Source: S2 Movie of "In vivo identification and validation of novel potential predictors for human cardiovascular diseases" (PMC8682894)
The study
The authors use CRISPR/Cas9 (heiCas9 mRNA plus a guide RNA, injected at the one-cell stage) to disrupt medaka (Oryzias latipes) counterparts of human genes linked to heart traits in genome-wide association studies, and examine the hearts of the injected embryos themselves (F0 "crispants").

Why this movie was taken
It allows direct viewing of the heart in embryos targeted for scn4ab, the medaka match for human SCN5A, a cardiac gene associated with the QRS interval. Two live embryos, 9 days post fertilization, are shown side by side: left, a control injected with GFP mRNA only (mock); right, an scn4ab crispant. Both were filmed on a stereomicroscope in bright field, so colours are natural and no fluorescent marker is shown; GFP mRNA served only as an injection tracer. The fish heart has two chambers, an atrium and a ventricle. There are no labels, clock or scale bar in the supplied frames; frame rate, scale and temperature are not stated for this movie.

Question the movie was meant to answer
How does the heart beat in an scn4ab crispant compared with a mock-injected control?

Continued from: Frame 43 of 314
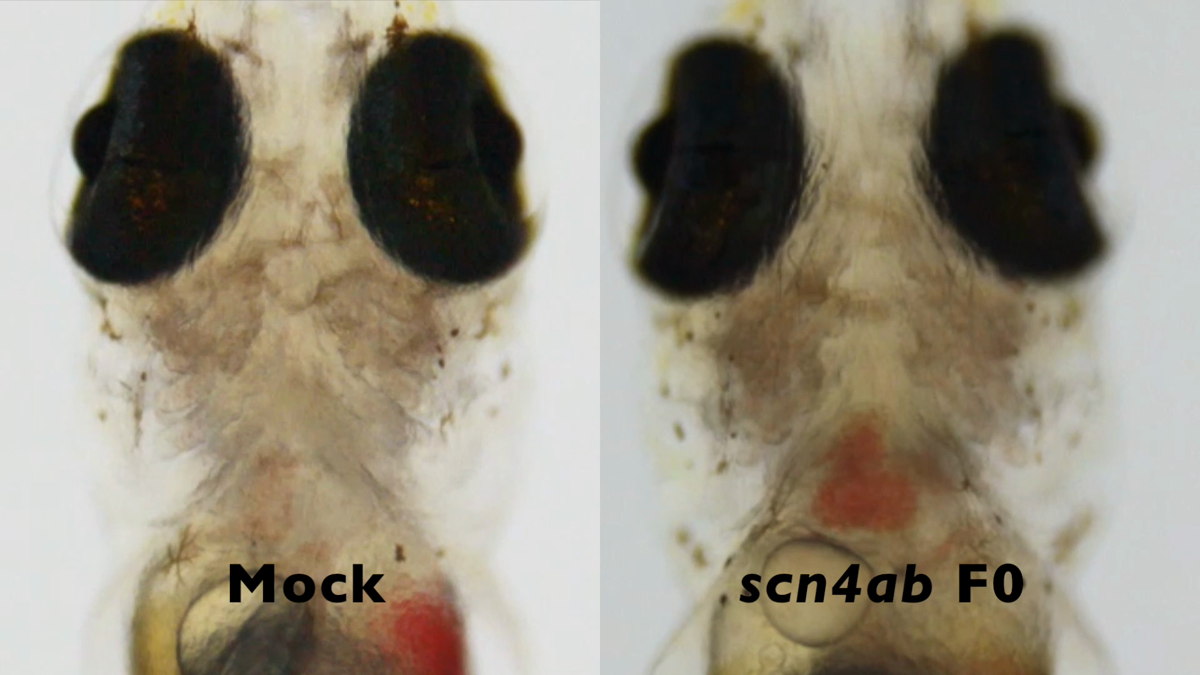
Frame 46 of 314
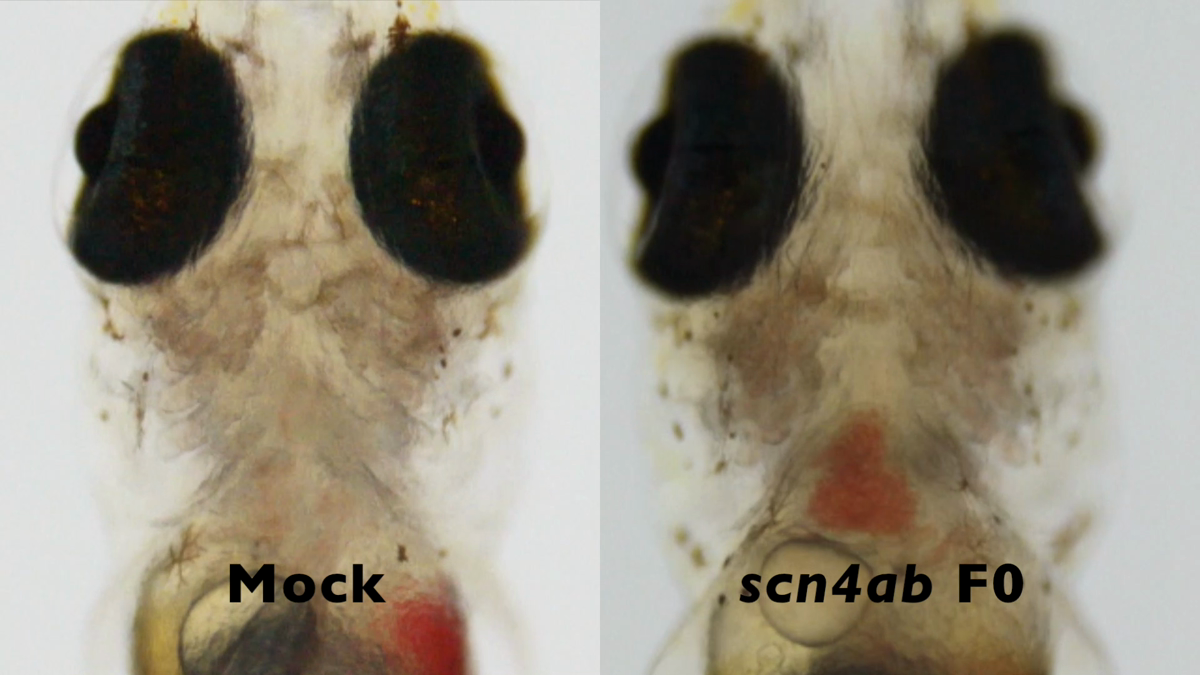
The control ventricle is now contracting and sending blood toward the gills. The midline blush holds almost steady at first, then begins to thin in the last step as a faint streak appears ahead of it in the outflow tract. Excitation therefore reached the ventricle about seven frames after its filling began, and the muscle then shortened quickly. In fish hearts generally, this delay arises where conduction slows at the atrioventricular canal, giving the ventricle time to fill. Blood also reappears, faintly, beside the midline, so the atrium is beginning to refill while the ventricle ejects. Again the atrial beat is followed by a ventricular beat.

The crispant's atrium beats again, about 15 frames after its last beat. Blood vanishes from the region beside the ventricle, and at the same moment the ventricle's base broadens toward the atrial side, its indentation softens, and its projected area grows by almost a tenth. The atrium has therefore pushed another portion of blood into a ventricle that has not ejected since the movie began. Whether the ventricle answers this beat cannot be judged so soon.

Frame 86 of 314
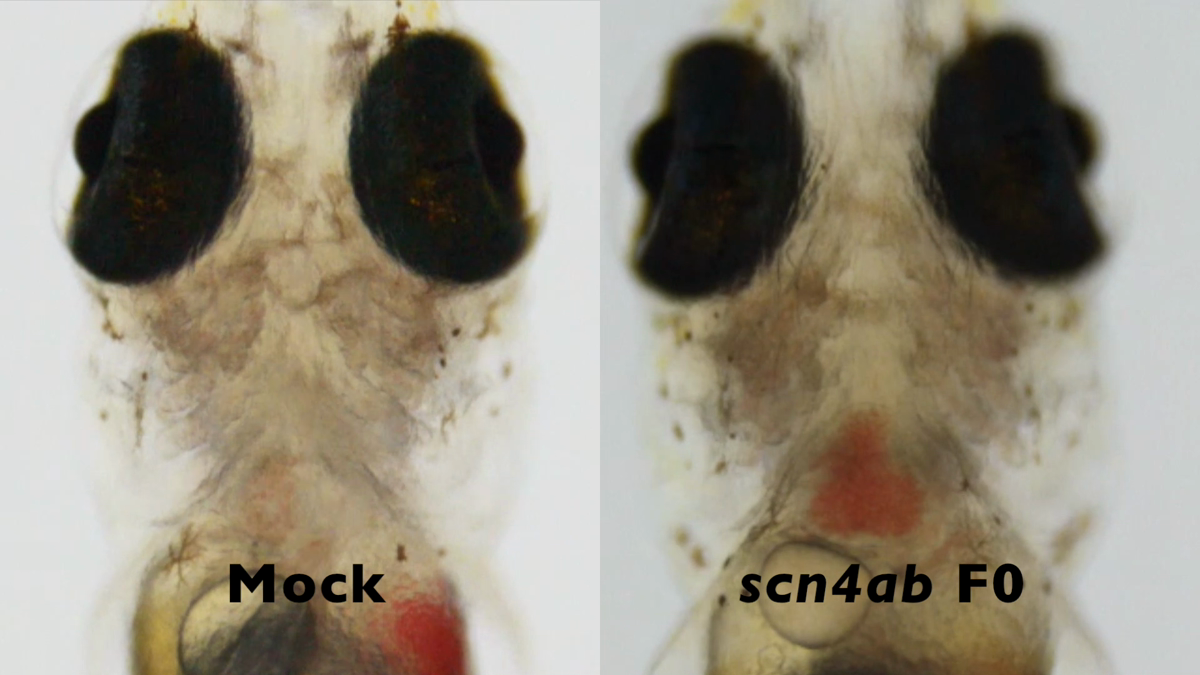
The control heart keeps a regular 1:1 rhythm. It finishes the ejection under way, runs through another complete beat, and ends with the ventricle filled again. Blood swells the outflow tract and then clears toward the gills while the atrium fills. The midline blush returns as the atrium empties, moves forward in turn, and reappears beside a pale atrium at the end. Matching phases recur about every 21 frames, so pacemaking and atrioventricular conduction look steady.

The crispant's atrium beats twice more, about 15 frames apart, and each beat adds a step to the ventricle, which grows by a further tenth without any outflow toward the gills. Its rounder, broader base is thus filling, with blood from successive atrial beats accumulating. The ventricle has now left several atrial beats unanswered while the control ejected each time, so a merely slow diastole is less likely. Failed excitation from reduced sodium current fits, but blood movement alone cannot exclude excited muscle that fails to contract, or weak local twitches in a mosaic wall.

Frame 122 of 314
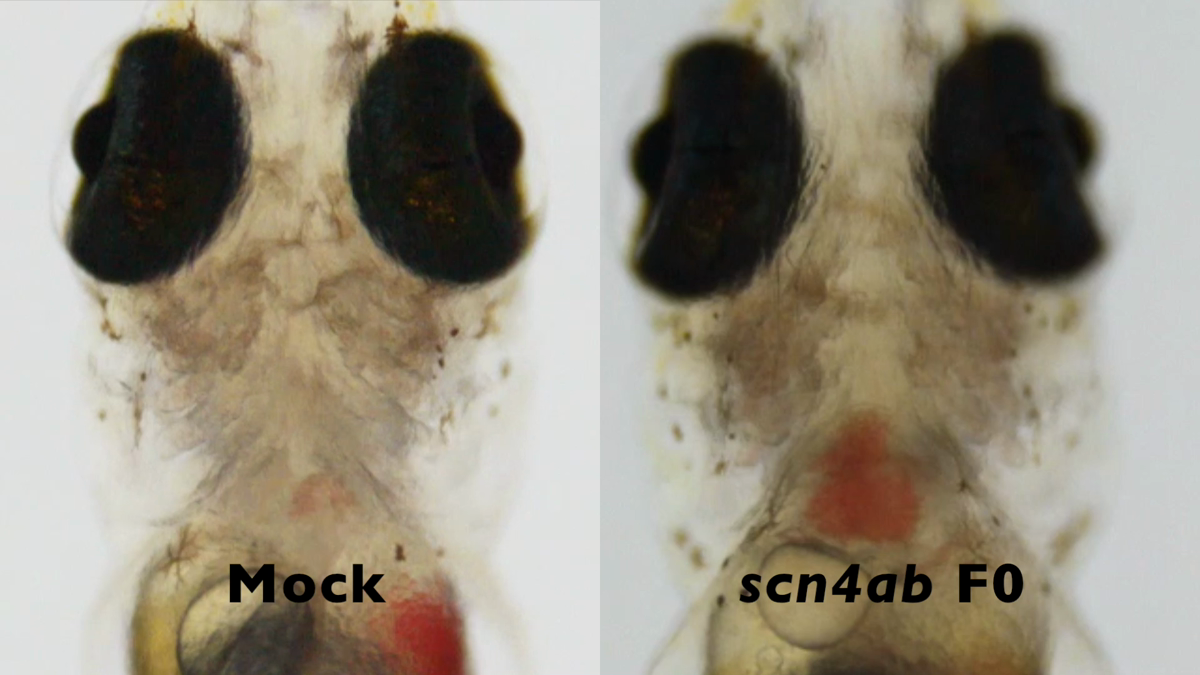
The control heart keeps its 1:1 rhythm, finishing one beat, completing another ejection and ending with the atrium full before the next ventricular filling. The midline ventricle empties as blood streaks into the outflow tract and the atrium fills. The atrium then fills the ventricle, which ejects again, and the outflow clears while the atrium refills. Like phases return after about 21 frames, as before, so conduction to the ventricle has not visibly failed in any beat followed.

The crispant's atrium beats three times, about every 15 frames, a somewhat faster rhythm than the control's if both sides play at the same speed. The ventricle takes up a smaller increment with each beat and ends about three quarters larger in projected area than at the start of the movie, the fullest it has been. The pool never pales and no blood advances toward the gills. The atrium is therefore still loading a ventricle that does not contract effectively. Loss of sodium current remains a plausible cause, but electrical block and failed contraction still cannot be separated.

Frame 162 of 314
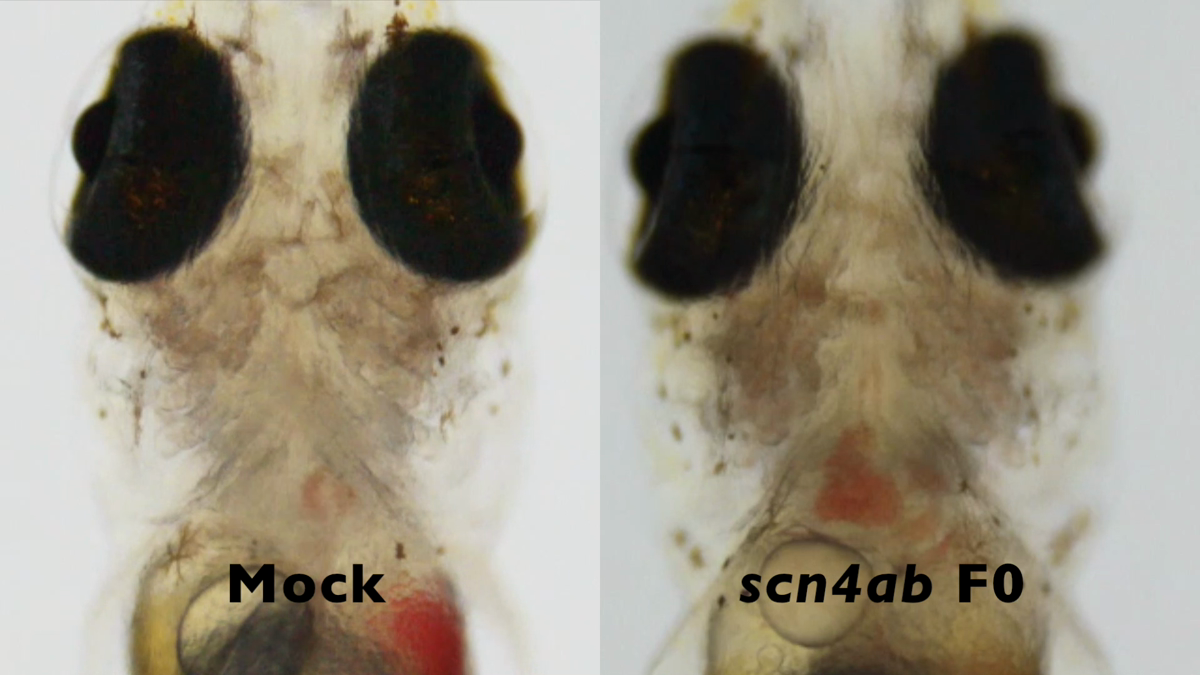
The crispant's ventricle contracts and ejects, the first such beat seen in this movie. The ejection begins about nine frames after an atrial beat, a delay near the control's. The engorged pool then shrinks over some 15 frames to less than a third of its projected area, as a large oval of blood appears ahead of it in the outflow tract. That oval then narrows slowly toward the gills, leaving only a trace by the end, probably as the elastic bulbus recoils. The atrium fills beside the emptying ventricle, then clears and partly refills it, and no ejection has followed that beat by the end.

The control completes two atrium-to-ventricle-to-outflow sequences over the same interval, about 21 frames each.

The crispant has ejected once while the control made about eight ejections, and it left seven earlier atrial beats unanswered. Because its outflow stays visible for over 20 frames, an earlier similar stroke within the movie would have been caught. Muscle that can eject this strongly argues against a general inability to contract and favours intermittent excitation, probably high-grade atrioventricular block. The delay suggests this beat was conducted from the atrium, but a ventricular escape beat is not excluded.

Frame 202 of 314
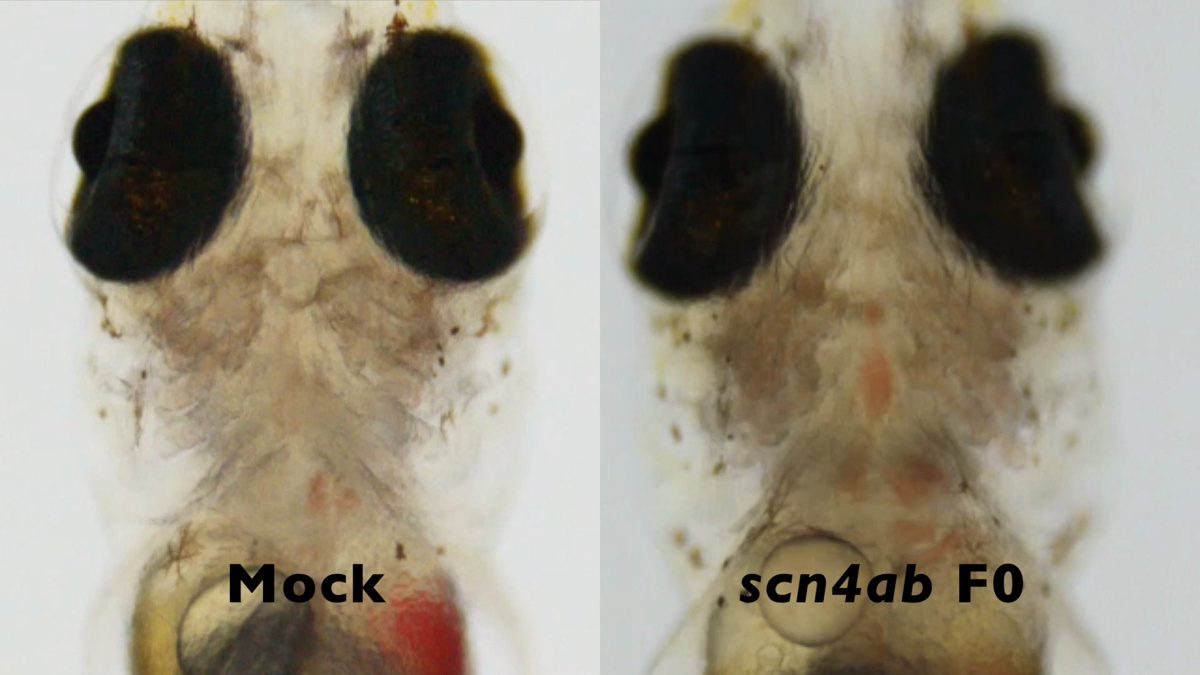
The crispant's ventricle refills and ejects again, this time just after an atrial beat. Its blood pool grows early on, as the blood in the neighbouring atrium clears, yet no ejection follows that atrial beat. The atrium then refills and empties a second time, about 15 frames later, bringing the ventricle to roughly 70% of its earlier fullest size. About six frames afterward, an oval of blood swells the outflow tract while the ventricle shrinks, and by the end the ventricle is nearly clear, blood has advanced toward the gills and the atrium has filled again. Near the end the atrial blood briefly narrows to a band without clearing, perhaps an atrial beat meeting a ventricle still contracted.

One atrial beat dropped and the next followed by ejection fits intermittent atrioventricular block, perhaps because reduced sodium current makes conduction marginal. Both ejections have now followed an atrial beat by a delay near the control's, which favours conducted beats over ventricular escape beats, although two pairings could be coincidence. Such complete emptying shows that the muscle can contract well. The second ejection begins about 60 frames after the first, four crispant atrial cycles or nearly three control cycles, far less than the silence before the first; the rhythm is irregular.

The control completes two more 1:1 beats, about 21 frames each.

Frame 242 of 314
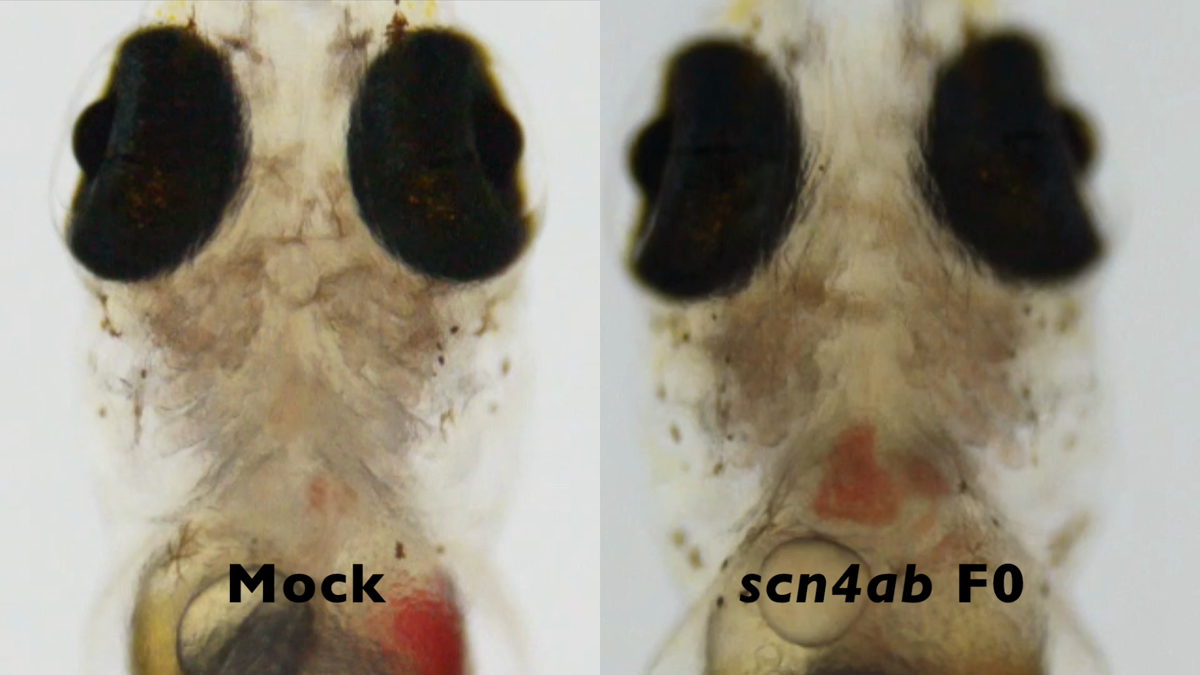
The crispant's atrium beats twice and refills the ventricle in steps, but neither beat is followed by ejection. The earlier stroke's blood drains from the outflow tract as the atrium fills. The atrium then clears while blood floods the nearly empty ventricle, refills, and clears again as blood broadens across the junction into a ventricle that becomes still fuller. By the end the atrium holds blood once more, beside a ventricle a little over half its greatest size and a clear outflow tract.

Blood therefore crosses the atrioventricular canal while ventricular contraction fails to follow. These atrial beats come about 15 to 18 frames apart, somewhat faster than the control's 21 if both sides play at the same speed, so pacemaking looks preserved. Combined with the strong strokes seen before, this supports intermittent, high-grade atrioventricular block, probably because reduced sodium current leaves ventricular excitation marginal. The ventricle may still have been refractory at the first atrial beat, but that explains the second less well.

The control completes two more 1:1 beats over the same interval.

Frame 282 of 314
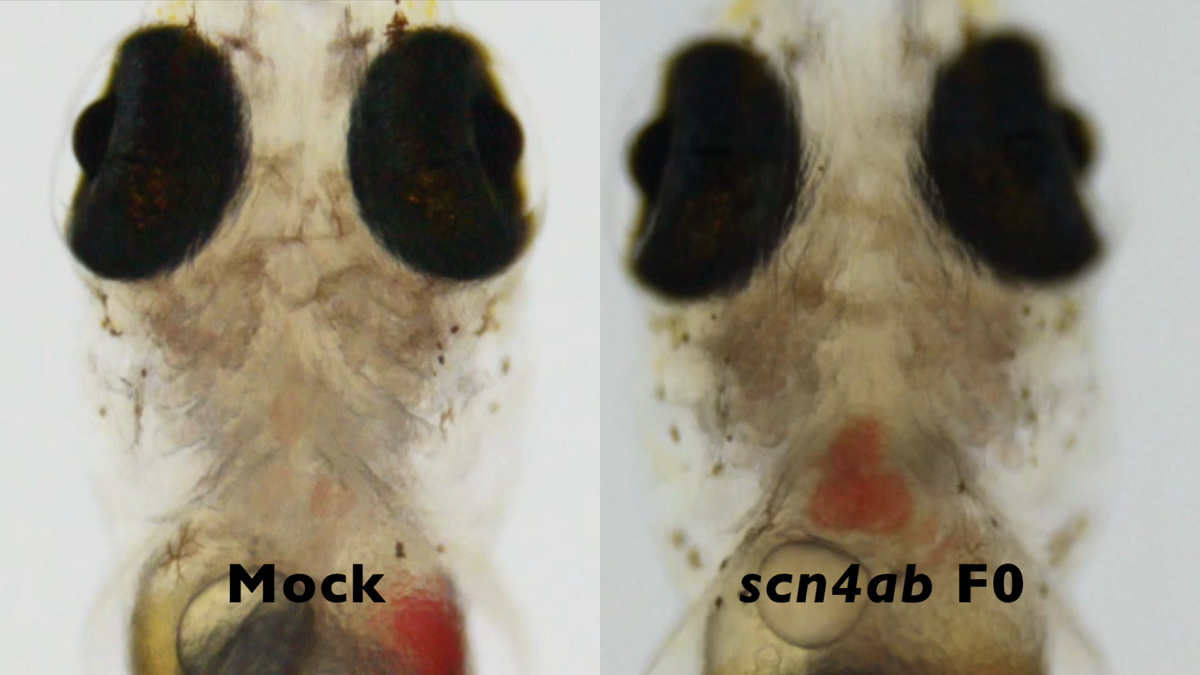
The crispant's ventricle is back in a long pause, filling without ejecting while the control completes two more regular 1:1 beats, about 20 frames each. The crispant's atrium beats three times, about 15 frames apart: each time blood collects beside the ventricle, then clears as the ventricle steps up in size, and no outflow follows. The ventricle gains about 40% in projected area and takes on a rounder base with a waist on the atrial side. These shape changes are real filling, so atrial output still moves forward across the atrioventricular canal.

About four control cycles have now passed since the last ejection, so refractoriness left by that beat no longer explains the silence. Two strokes fairly close together between long pauses make an irregular rhythm, which fits high-grade atrioventricular block with occasional conduction. Patchy loss of sodium current in a mosaic heart could make excitation this marginal, but blood movement cannot show where it fails, at the atrioventricular canal or within the ventricle.

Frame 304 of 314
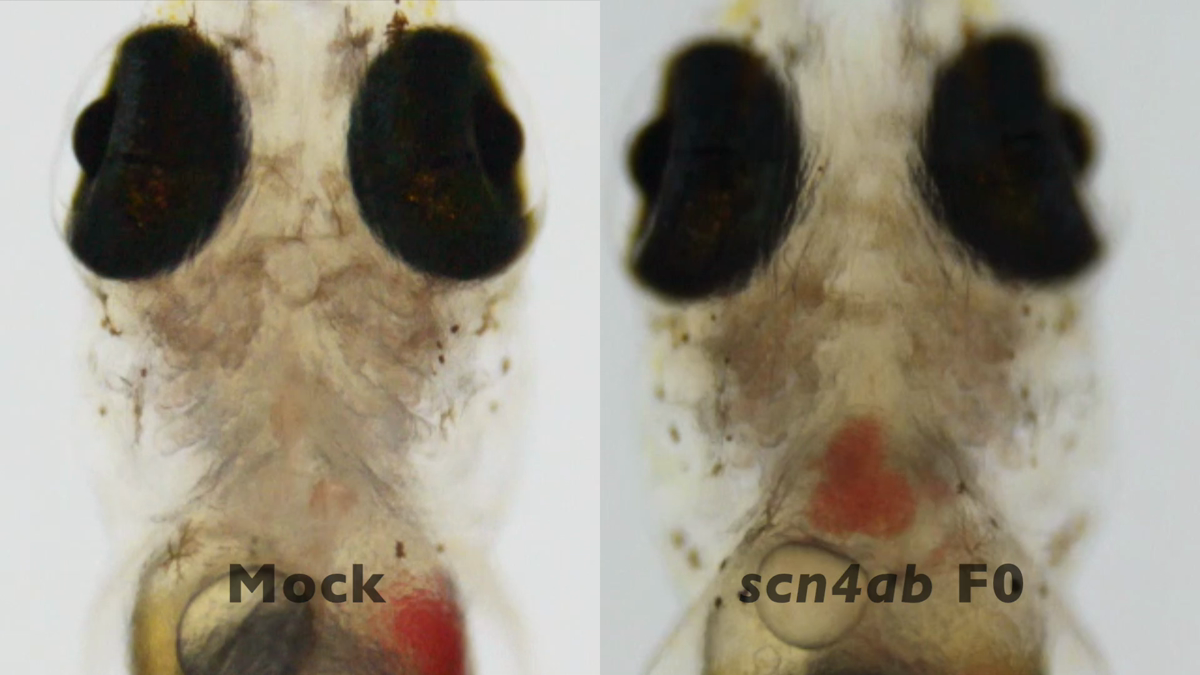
The crispant's atrium keeps beating while its ventricle stays silent. Blood fills the atrial region beside the ventricle, clears within a few frames, then returns by the end. The two fillings are about 15 frames apart, against about 21 in the control, so the atrium beats at least as fast as the control's if both sides play at the same speed. The ventricle grows again and stays dense, with no blood in the outflow tract, so each atrial beat still adds blood to a chamber that does not eject it.

The control completes one more 1:1 beat in about 22 frames and returns to its starting phase, with blood swelling the outflow tract and the atrium partly refilled.

About five control cycles have now passed without a crispant ejection. Continued atrial activity makes pacemaker failure an unlikely cause, and the earlier strong strokes argue against general contractile failure. High-grade atrioventricular block remains the best reading, probably from reduced sodium current, though electrical recordings would be needed to locate the failure and one mosaic embryo cannot show how typical it is.

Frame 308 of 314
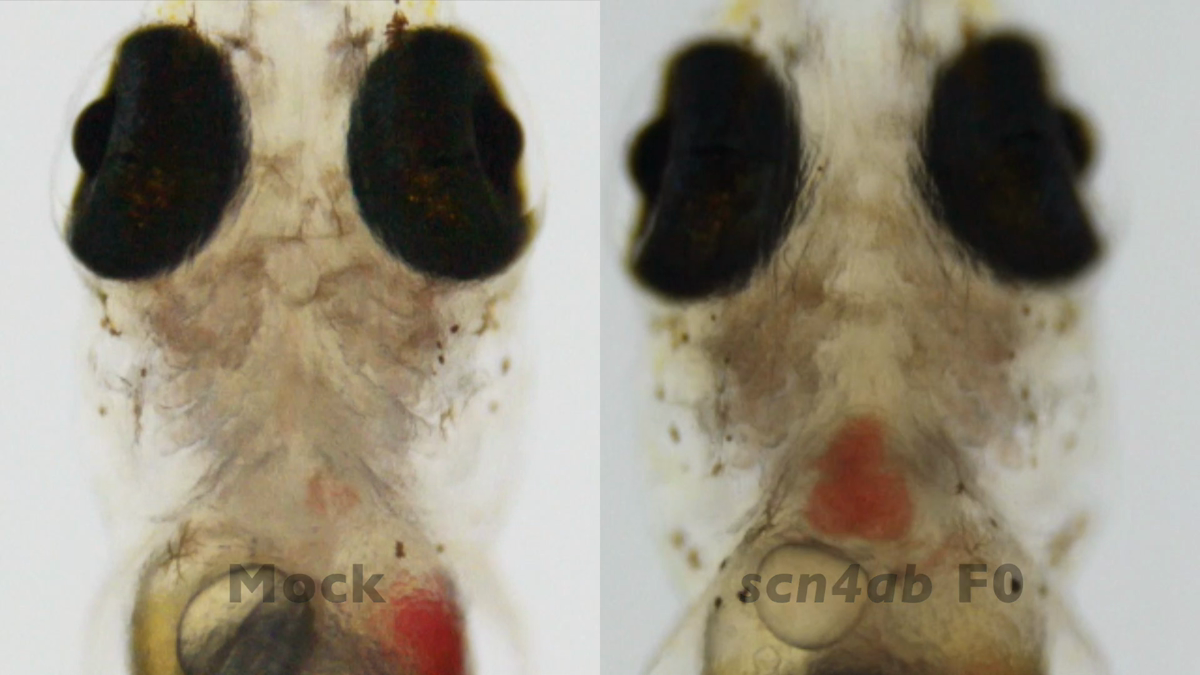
The crispant's atrium contracts again, and the ventricle does not answer within the frames that remain in this interval. Blood stays in the atrial region at first, then vanishes within three frames, leaving greyish tissue; so quick a loss suggests contraction of the atrial wall rather than slow drainage. At the same moment the ventricle's notch on the atrial side softens, its base becomes rounder and its projected area grows by about 4%. This is another portion of atrial blood entering the ventricle, because the pool stays dense and no blood enters the outflow tract. A conducted beat could still follow after a normal atrioventricular delay, so this atrial beat cannot yet be counted as blocked.

The control is in its usual pause: the blood in the outflow tract drains toward the gills while the atrium goes on filling and the ventricle stays pale, with the next atrial contraction not yet visible.

